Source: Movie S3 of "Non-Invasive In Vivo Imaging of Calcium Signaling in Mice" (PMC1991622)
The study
The authors made transgenic mice carrying GFP-aequorin, a calcium-sensitive bioluminescent reporter, in the mitochondrial matrix. They test whether its light can be recorded from outside the body of live, moving animals and compared with their behaviour.

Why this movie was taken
It is one of the example clips from a longer recording of a newborn pup (P1), unrestrained and not anaesthetised. The transgene was activated ubiquitously (cross with PGK-Cre), and the pup was injected i.p. with coelenterazine, the substrate aequorin needs to emit light. Single panel: the grey image is the video of the pup under infrared light; the pseudocolour overlay is bioluminescence, reporting mitochondrial calcium (scale 0.00174-0.00377 photons/pixel, smoothed to 3.5 mm). Video and light were recorded together at 25 Hz. Each video frame is 40 ms; each overlay sums 160 ms of light in a window sliding by 40 ms. Playback is real time. The red clock gives seconds of the recording (308 to 314 s). The camera field was 8 x 6 cm; there is no scale bar, and the frames may be cropped.

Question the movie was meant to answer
What does the pup do during this clip, and when, where and for how long does calcium-dependent light appear on its body in relation to any movement?

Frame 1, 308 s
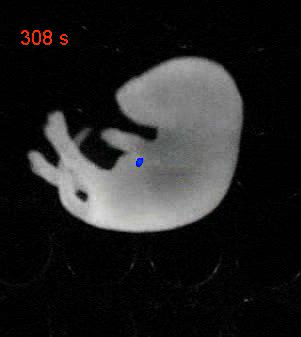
The newborn mouse moves in spontaneous bouts driven by immature spinal and brainstem circuits. Motor neurons excite skeletal muscle, whose sarcoplasmic reticulum releases calcium to trigger contraction. Mitochondria lying close to those release sites take up part of that calcium through the uniporter, and in other work this stimulates the dehydrogenases that feed ATP production, matching energy supply to contraction. Here GFP-aequorin sits in the mitochondrial matrix: calcium binding makes aequorin oxidise its coelenterazine and pass the energy to GFP, which emits light. Since each charged molecule reacts only once and emission rises steeply with calcium, large, synchronous rises should dominate. The transgene is active throughout the body, so muscle is the likely main source during movement, but light alone cannot identify the tissue. The clip tests whether such light coincides with behaviour.

At 308 s the pup lies on its side with its trunk curled and its nose toward its forelimb, the hindlimbs extending forward past the belly. Mitochondrial calcium light is nearly absent: only one tiny patch, at the low end of the scale, lies on the ventral trunk just behind the forelimb. With so few photons in 160 ms, it could be a small local calcium rise or chance background. One frame cannot show whether the pup is still, but there is no widespread calcium response.

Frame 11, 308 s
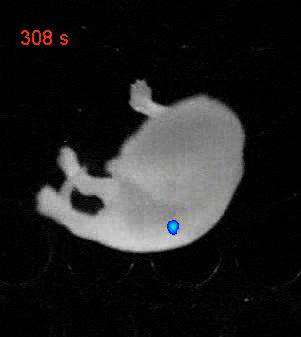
The pup breaks into a whole-body bout in under a second, and its mitochondria show a brief, patchy calcium rise around the start. Light spreads over the trunk behind the forelimb as the hindlimbs begin to swing, while head and trunk still barely change. It is strongest as the far forelimb swings up beside the head and the hindlimbs move fast enough to blur. Light therefore starts together with hindlimb motion and roughly 80 ms before the fast head and trunk movement. This fits motor neurons probably releasing calcium in trunk muscle shortly before its force builds, with mitochondria quickly taking some up.

The light then disappears while the head tucks down and the trunk curls further. Calcium has probably fallen below the steep range of aequorin emission, while later motion may need weaker contraction or be partly passive. Light stays on the trunk rather than the moving limbs, suggesting trunk muscle, although intraperitoneal substrate could favour trunk tissues. The single patch now low on the flank could be a new local rise or background.

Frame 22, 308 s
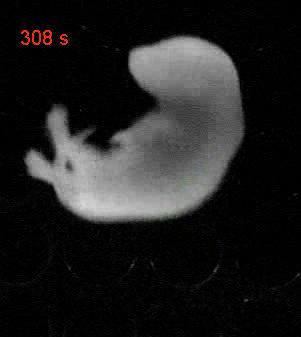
The pup reverses its curl in a second whole-body movement, and trunk mitochondria take up a stronger pulse of calcium as it starts. The small flank patch first brightens for one frame and then fades almost to nothing, so it was not a steady build-up. Light then bursts across the mid-flank just as the trunk begins to open and the head moves away from the belly, peaks as the body straightens, and is nearly gone at full extension. This would fit a synchronous motor neuron volley to trunk extensors, with mitochondria loading during the release phase. The 160 ms window stretches the flash, so the true calcium pulse could be shorter.

The pup then flexes again, the hindlimbs swinging forward and the snout coming round, without detectable light. This return is large and fast, which weakens my earlier idea that dark movement is simply weaker. Flexors may be deeper or hidden from the camera, elastic recoil may contribute, or local charged aequorin may be partly spent. Movement alone clearly does not guarantee detectable light.

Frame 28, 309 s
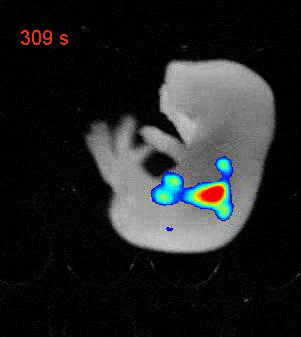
The pup carries on a flexion that began in the dark, and its trunk mitochondria now load with calcium as the hindlimbs join it vigorously. At first the trunk curls tighter and the forelimb reaches forward without detectable light. A faint mid-flank patch then appears, and within the next 40 ms light covers sites from the belly side behind the forelimb to the flank near the back. These appear together, with no visible wave between them, as the hindlimbs blur while swinging toward the head and the forelimb extends. The light is still strong in the current frame, most intense in the flank toward the back.

The abrupt, simultaneous rise fits a fresh motor volley added to a curl already under way, probably recruiting many trunk fibres together, perhaps with co-contraction of flexors and extensors. Smoothing prevents assigning the patches to individual muscles.

Flexion can therefore be lit, and local aequorin is clearly not exhausted, so neither movement direction nor a spent reporter explains the dark return. Recruitment strength and synchrony may matter more, though the light is the only hint of recruitment here. The fast limbs themselves remain dark.

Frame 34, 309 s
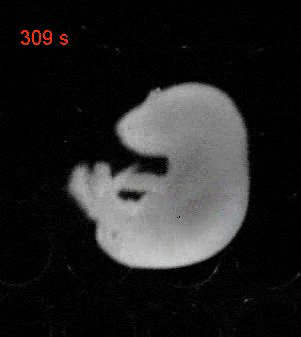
The trunk's mitochondrial calcium response ends abruptly, while the pup goes on moving without it. The light holds while the posture barely changes, shrinks to its strongest site on the flank toward the back, and is gone within about 120 ms. Because each overlay sums 160 ms, this looks like a sliding window emptying, so most emission had probably stopped around the previous frame. The flank still faces the camera, so turning is unlikely to have hidden it. The motor volley has probably ended, so that muscle stores stop releasing calcium and sarcoplasmic reticulum pumps clear the cytosol. Mitochondria export their share too; in zebrafish embryo muscle their calcium signal decays more slowly than the cytosolic one [PMC6862566]. Since emission is steep and weak light falls below the display scale, matrix calcium need not be back at rest.

Only then does the larger head movement follow: the snout swings round toward the feet, the back rounds, and the feet draw down. Residual force, momentum or weaker recruitment could carry this dark phase. A faint flank spot reappears briefly, but is too small to separate from background.

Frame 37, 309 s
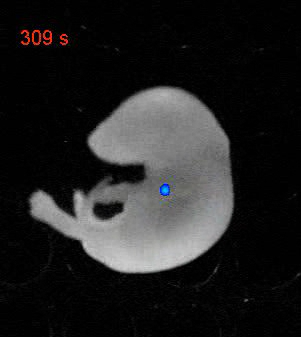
The pup's hindlimbs stop moving as a pair. One leg extends first, its foot swinging away from the head, while the other foot stays folded beside the forelimb and only begins to draw back at the end. As that foot withdraws, a thin curved structure reaching up to the forelimb is uncovered, probably the tail. The trunk stays curled, but the head and body shift together toward the belly side, with the head shifting slightly farther, so part of the foot's travel is carried by the body. The first leg's additional movement suggests separate spinal drive to its hip and knee extensors, although release from the tight curl could also let it unfold passively.

Through most of this roughly 120 ms, the mitochondria give no detectable light, and the extending leg stays dark throughout. This again shows that limb movement alone does not predict a signal. Only at the end does a small, low-scale patch appear on the trunk behind the forelimb, the region where light has begun before. It could mark the first mitochondrial calcium uptake of a new trunk volley, but a single small patch could equally be chance photons. Whether it spreads will help decide.

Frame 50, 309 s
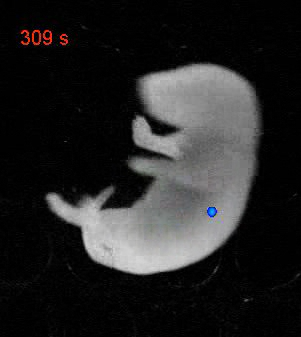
The pup's trunk mitochondria take up a brief pulse of calcium while its trunk posture barely changes, and a largely dark extension follows. The small patch behind the forelimb does spread and brighten, joined by a second site lower on the flank. The lower light outlasts the upper, and both vanish within about 160 ms. This makes chance photons unlikely and supports a motor volley, perhaps bracing the trunk by co-contraction. Meanwhile the second hind foot finishes unfolding and comes to lie beside the first, so the trunk may be braced against a moving leg. This leaves the tapering tail alone between the hindlimbs and the forelimb.

The head then begins to lift slowly. Over the last 160 ms or so the trunk opens quickly and the forelimbs separate. Only tiny, low-scale spots accompany this, so they cannot be told from background. Because the window stretches the flash, muscle calcium release probably ended well before the fast opening, too early for a simple twitch delay. Other fibres below detection, or elastic recoil as flexors relax, could drive it.

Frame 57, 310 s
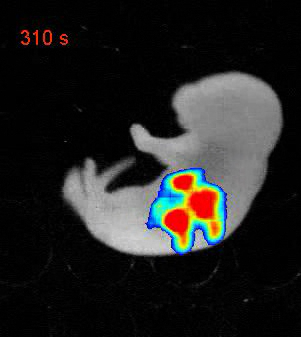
The pup finishes opening its front half almost in the dark, and then its trunk mitochondria take up the strongest calcium pulse so far. The head swings away from the belly, slows and nearly stops while only a flickering, low-scale spot appears, probably background. A small, bright site then appears low on the flank, and within 40 ms light bursts across the trunk from behind the forelimb to the flank toward the back, growing to three sites at the top of the scale. The flank already faced the camera while dark, so opening did not simply expose it.

A hindlimb begins to extend behind the rump about 80 ms before this first bright site, while the head and chest hardly move; the hindlimbs then blur as they swing forward. A synchronous new motor volley probably recruits trunk fibres, either bracing the body against the moving legs or starting the next flexion. Continued growth partly reflects the filling window. The earlier extension at 308 s flashed at its start, so the light does not follow a fixed phase of movement; it may instead follow the motor volley, which is not recorded here.

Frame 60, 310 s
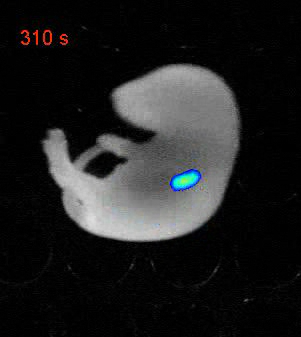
The pup turns its open posture into a whole-body curl, and the strong trunk calcium pulse collapses as the curl gathers speed. The light still covers the flank while the head starts toward the belly at about half the speed it soon reaches. It then shrinks within about 40 ms to one main site behind the forelimb, which dims as the snout swings toward the feet, the back rounds and the forelimb folds in.

So sudden a loss suggests the brightest emission was a short flash, now leaving the 160 ms window, and that it came mostly before this head movement, while the head was nearly still. Muscle calcium release preceding force fits this order, so of my two readings, starting the next flexion now looks likelier than bracing alone, though the two could coexist. The last patch may mark fibres or mitochondria whose calcium falls later, but few photons remain. Continuing movement in fading light probably reflects force outlasting release, plus momentum.

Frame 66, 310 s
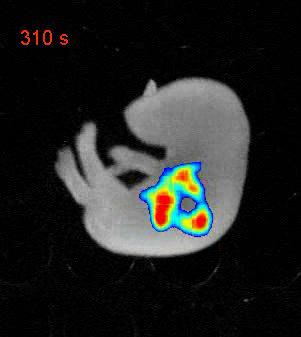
The pup's motor circuits probably fire another strong trunk volley soon after the last, since its mitochondria take up a fresh burst of calcium after only a short dark gap. The lingering patch vanishes within about 80 ms, fitting the tail of the sliding window as much as slowly clearing fibres. While dark, the head lifts and the curl loosens slightly; the feet separate.

The curl starts closing again before light returns. A weak patch then appears on the flank, and about 40 ms later light covers much of the trunk, with two of its three sites at the top of the scale. So abrupt a rise suggests synchronous recruitment added to a movement already begun, so light does not always lead movement. A tip, probably the far forepaw, emerges beyond the snout as the burst starts, suggesting coordinated trunk and limb drive, though both near forelimb and hindlimbs remain dark. The unlit centre is probably photon sampling and smoothing rather than silent tissue.

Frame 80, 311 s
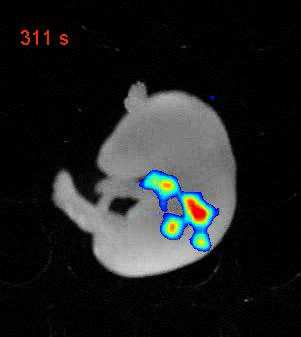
The pup's trunk motor volley has probably ended, and a rare pause follows before its trunk mitochondria load with calcium again. At first the strong light persists as the snout turns toward the belly, the far forepaw pushes out beyond the head and the hindlimbs draw together. It then vanishes within about 120 ms, shorter than the summing window, so most strong emission had probably stopped while it still looked bright.

For roughly the next 200 ms the pup lies almost still with no detectable signal. This fits a quiet phase between volleys, with calcium back below the steep range of aequorin, while residual tone or passive posture holds the curl.

A weak flank patch then appears while the pup is still motionless, and becomes four separate patches about 80 ms later. Only in the frame after that do the hindlimbs shift and the snout begin to close onto the near forelimb, as the light strengthens. Here light leads visible movement by about 40-120 ms, fitting calcium release in freshly recruited trunk flexors before their force shows. Such rapid re-lighting again argues against exhausted reporter. The lone speck just off the head shows that tiny spots can be background.

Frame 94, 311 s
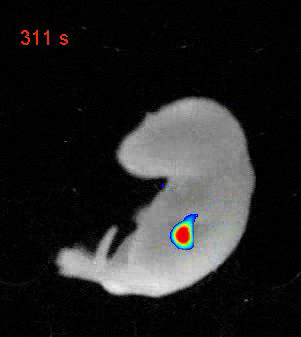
The pup holds its curl through one trunk calcium pulse, then reverses into a strong extension that begins with another. Mitochondria stay brightly lit while the posture barely changes, with the snout still against the forelimb, so the presumed volley may produce near-isometric force, muscle working against a body already folded. The light then fades within roughly 200 ms, including the 160 ms window. In the dark phase that follows, the hindlimbs separate and start to swing down, probably under local spinal drive with too little recruitment to detect.

Light next bursts over the flank while the head is still motionless. About 40 ms later the snout begins to lift off the forelimb and the hindlimbs draw away faster. The trunk keeps opening quickly while the light shrinks to one intense flank site. Trunk extensors are the likely source, perhaps bracing with flexors. Light follows the first hindlimb movement but just precedes head movement, which fits calcium release before force in the front of the body, and the shrinkage fits force outlasting release. Unlike the largely dark extension at 309 s, this one is lit, so movement direction alone does not set the signal.

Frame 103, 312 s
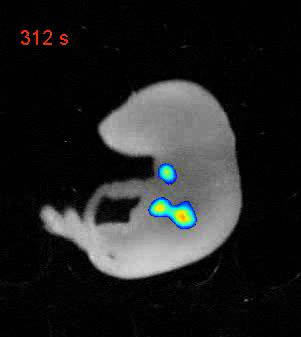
The pup's trunk calcium pulse ends while its extension finishes, and a new pulse starts only after it has begun to curl again. The last flank site dims and is gone within about 120 ms, yet the head sweeps fastest away from the belly as it disappears. Because this is shorter than the summing window, most mitochondrial emission had probably stopped before the fast opening, so residual force, momentum or undetected recruitment likely completed it.

The head and trunk then almost stop for about 120 ms in the dark, although the near forelimb reaches forward, suggesting limb drive with too little calcium-dependent light to detect.

The snout next drops and the hindlimbs draw up, still dark. Light then appears abruptly at three sites, one at the chest in front of the forelimb base and two behind it. This fits a fresh volley joining a flexion already under way, as at 309 and 310 s. The chest site may include shoulder or neck muscle, but smoothing prevents assigning it.

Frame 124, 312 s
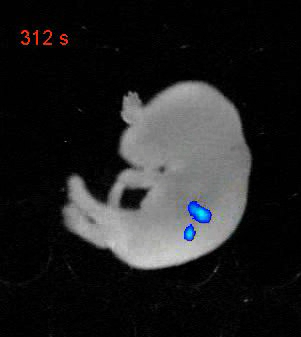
The pup's trunk mitochondria load with calcium twice during this curl, first moderately and then in one of the strongest pulses so far, probably two motor volleys. The three-site signal first grows for about 80 ms: the mid-flank saturates, a new site appears toward the back, and the chest site joins the flank light, while the snout tips slightly toward the chest. It then shrinks to low-scale spots, and only after that does the snout close onto the near forelimb, in the dark. The head and trunk then loosen slightly, with only faint flank patches.

Light next covers most of the flank within 40 ms, with several sites at the top of the scale. The head barely moves at first; about 80 ms later it turns back toward the belly, the far forepaw emerges beyond it and the feet separate. The strong light lasts four frames, the length of the summing window, then drops to three weak patches and to nothing. Nearly all emission therefore fell in a flash of roughly 40-80 ms, suggesting brief, synchronous recruitment, probably of trunk flexors, with force outlasting calcium release as the head tucks further.

The head finally eases back slightly and the hindlimbs shift, with two low-scale flank patches that could be a small new rise or background.

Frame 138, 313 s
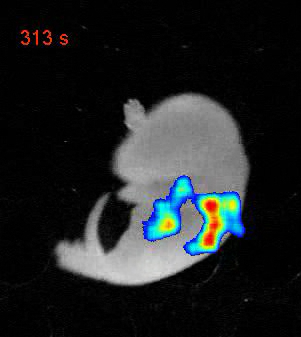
The pup's trunk muscles probably fire an exceptionally strong, synchronous volley, giving a saturating mitochondrial calcium flash over most of the mid-flank. It grows where the two weak patches lay, so those probably marked its onset. Posture barely changes as it peaks; about 120 ms later the head has lifted off the near forelimb while the light has broken up, and it drops back as the last emission goes. This is among the clearest cases of light preceding movement, fitting calcium release before force.

The next movement reverses that order. The feet separate and the hindlimbs swing down in near-darkness, uncovering the tail. Light then returns first near the back, as a small patch that widens while the hindlimbs keep swinging, and about 40 ms later a second band appears behind the forelimb. The rear body opens while the head stays tucked, and the head first turns as both bands are lit. This suggests lumbar and hindlimb extensor drive begins first and trunk muscles, perhaps the dorsal ones earliest, are then recruited to extend or brace the body.

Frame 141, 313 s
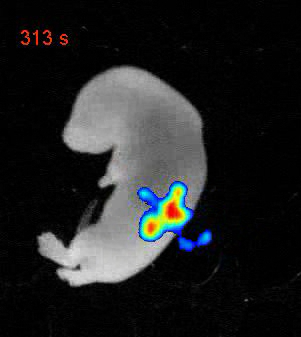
The pup turns its rear-first opening into a whole-body extension, and its trunk mitochondria keep loading with calcium as the movement begins. Flank emission strengthens to saturation over about 80 ms as the snout lifts off the near forelimb, the head sweeps away from the belly and the back unrolls. It then shrinks while the body continues to open, and the feet lift and separate. This makes trunk extensor drive likelier than the bracing alone I suggested earlier, though co-contraction may contribute.

The band toward the back stays in place while the body moves out from under it, leaving light beyond the skin. That is earlier emission retained in the 160 ms window, and its near disappearance now shows that this early pulse has largely ended. A newer site toward the mid-flank brightens last, suggesting recruitment continues into the extension. Because the body moves beneath the summed light, this shift need not mean calcium spreads between muscles.

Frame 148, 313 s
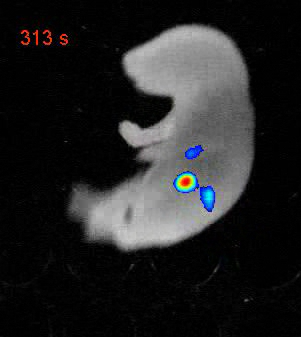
The pup finishes its extension almost in the dark, then its hindquarters begin to flex before a new trunk calcium pulse appears. The flank emission collapses to low-scale patches within about 80 ms while the snout keeps lifting and the trunk straightens, so the recruitment I suggested was continuing into the extension was short-lived. Residual force, momentum or drive below detection probably completes it. At full extension no clear mitochondrial signal remains.

The feet then blur as the hindlimbs swing toward the belly and the rump curls under, with only tiny spots. The head stays lifted and both forelimbs emerge from the chest, so rear and front are driven differently, suggesting lumbar circuits start this flexion. Light follows within about 40 ms: one intense mid-flank site and two weaker ones. This probably marks trunk muscle joining a movement already begun, though the main site is scarcely wider than the smoothing and may represent few photons.

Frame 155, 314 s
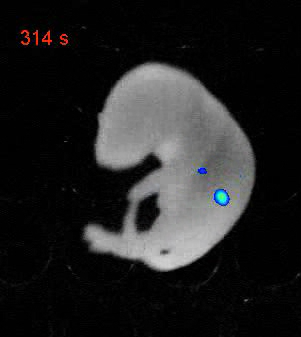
The pup's trunk muscles probably fire one more strong, synchronous volley, and the head joins the flexion that the hindquarters began. The main mid-flank site does grow, so it marked the start of the pulse rather than a few stray photons. In the first 40 ms two flank sites saturate while the hindlimbs finish their fast swing and the head still lifts. The body then almost stops as mitochondrial calcium light spreads to saturation across the flank, and the head only starts to dip at the peak, about 120 ms after the first bright site.

Within the next 80 ms the light collapses to a weak band as the snout drops toward the belly and the back rounds. Since that is half the summing window, most emission came before the fast head movement, fitting calcium release before force. The same pulse therefore follows hindlimb flexion but precedes head flexion, which may mean that drive passes from rear to front.

The feet then swing down, away from the head, with only small flank patches remaining, so the limbs again move without detectable light of their own.

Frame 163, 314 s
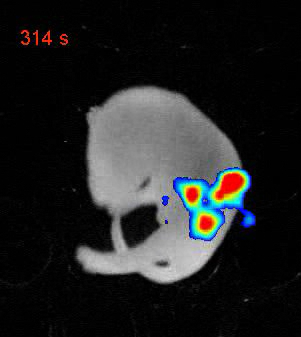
The pup's motor circuits probably pause briefly, then fire another strong trunk volley that starts a new curl. The leftover flank patch fades to low-scale spots while head and trunk hold nearly still, so it was not the start of this pulse. One hind foot drops away from the other in this near-dark phase, suggesting separate limb drive or passive release, with no light of its own.

As the feet come back together, trunk mitochondria begin loading with calcium at three places: behind the forelimb, on the lower flank and along the back. Within 40 ms the lower flank and back sites saturate, while the head has hardly moved; it starts to dip slightly in the next frame. The snout drops quickly toward the near forelimb about 120 ms after light began, with the light still strong and the site behind the forelimb now saturated too. Calcium release preceding neck and trunk force fits this order, and limb movement before head movement again weakly supports rear-to-front drive. Light just beyond the back probably reflects smoothing and earlier emission as the body shifts.

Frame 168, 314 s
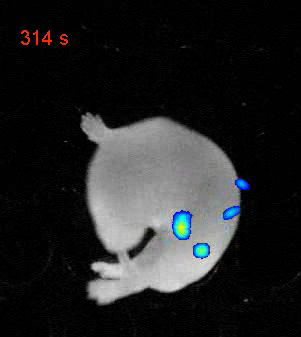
The pup completes its curl as the trunk calcium pulse behind it ends. Three sites, two on the flank and one along the back, are still saturated while the head is already dropping. Mitochondrial calcium light then collapses within about 40 ms to weak patches, just as the head tucks fastest toward the hindlimbs, the far forepaw emerges beyond it and the feet separate. A drop so much quicker than the summing window means most photons came in a short flash before the fastest movement, again fitting calcium release preceding force. The trailing light, including two small spots lying along the edge of the back, probably includes the emptying window as well as any late release.

For roughly the next 80 ms the pup holds the curl almost still, with only weak patches. Lingering force or weak muscle tone below detection could maintain it. The hind feet then shift slightly while the head stays tucked, as a patch behind the forelimb brightens and a second appears toward the rump. These may mark a new volley, since similar patches have sometimes grown into one, but others faded, so chance photons remain possible.

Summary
The newborn pup makes repeated whole-body movements, probably driven by immature spinal and brainstem circuits. Motor neurons excite muscle, the sarcoplasmic reticulum releases calcium, and nearby mitochondria take some up, making matrix GFP-aequorin emit. Muscle is the likely source, but the light does not identify it, and no motor activity was recorded here.

At 308 s the curled pup is almost dark, then starts moving with a patchy trunk flash, and a stronger flash accompanies its reversal. At 309 s some flexion and extension is nearly dark, while one weak pulse comes with little trunk movement. From 310 to 312 s, strong trunk flashes repeat as the pup curls, holds or extends, with a short still, dark pause around 310-311 s. The strongest flash, at the turn of 313 s, precedes a head lift, and rear-first opening leads to a lit extension. At 314 s more flashes accompany curling, and the movie ends with the pup tightly curled and separate weak patches lit. Fourteen pulses occur in all, in curling, holding and extending alike, so movement direction does not set the signal; recruitment strength and synchrony may.

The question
The movie answers this partly. The pup, lying on its side, repeatedly curls, extends and swings its limbs, with brief pauses. Clear light comes almost entirely from the trunk, from behind the forelimb across the flank to the back, and occasionally the chest. Pulses stay above half their peak for about 80-160 ms as displayed, so emission is probably shorter than the 160 ms window. Averaged over the pulses, movement rises within about 40 ms after light appears. Light clearly precedes movement after the pause at 311 s, and precedes fast head movement at 311, 313 and 314 s. At 313 s the light stays where the body has just been, so the window seems to look backward in time: it lengthens each flash's tail but should not create the lead. Light sometimes joins movement already begun (309, 310, 312 s), and sometimes appears with little trunk movement (309, 311 s). Several large movements are dark. The 308 and 309 s frames show near-dark states; 311 and 313 s show strong trunk light. Tissue source and exact lead remain unresolved.

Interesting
First, the trunk pulses recur about twice a second. Successive peaks are usually 0.40-0.56 s apart, with one gap of 0.72 s, whether the pup curls, holds or extends. A bursting motor network could set this rhythm. Breathing muscles are an alternative, because newborn rats breathe about 140 times a minute [PMC7946987] and the light lies over the trunk. Against this, a motionless pup in the companion startle movie stays essentially dark for about 0.9 s, then flashes about one frame before its fastest movement. I am confident of the recurrence over these few seconds, not of its origin. Trunk and diaphragm electromyography with the light could separate the two.

Second, most strong flashes stay bright for about four frames, the length of the window, so most emission may take only 40-80 ms. The startle movie, unsummed at 40 ms, likewise shows a strong trunk flash absent from the next frame. In zebrafish embryo muscle the mitochondrial signal decays more slowly than the cytosolic one, and aequorin light rises as about the 2.5 power of calcium [PMC6862566]. The display threshold may therefore hide a slower tail. Full photon counts and a matrix-targeted fluorescent sensor could test this.

Third, the limbs move fast without clear light. Trunk muscle may be recruited more massively, intraperitoneal coelenterazine may charge trunk aequorin better, or small limb muscles may emit too few photons. Intravenous substrate and measurement of total limb aequorin would separate these. Hindquarters also sometimes move before trunk light and head movement (310, 311, 313, 314 s). This may mean rear-to-front drive, but passive mechanics could contribute, and confidence is low; electromyography at several levels along the trunk could test it.

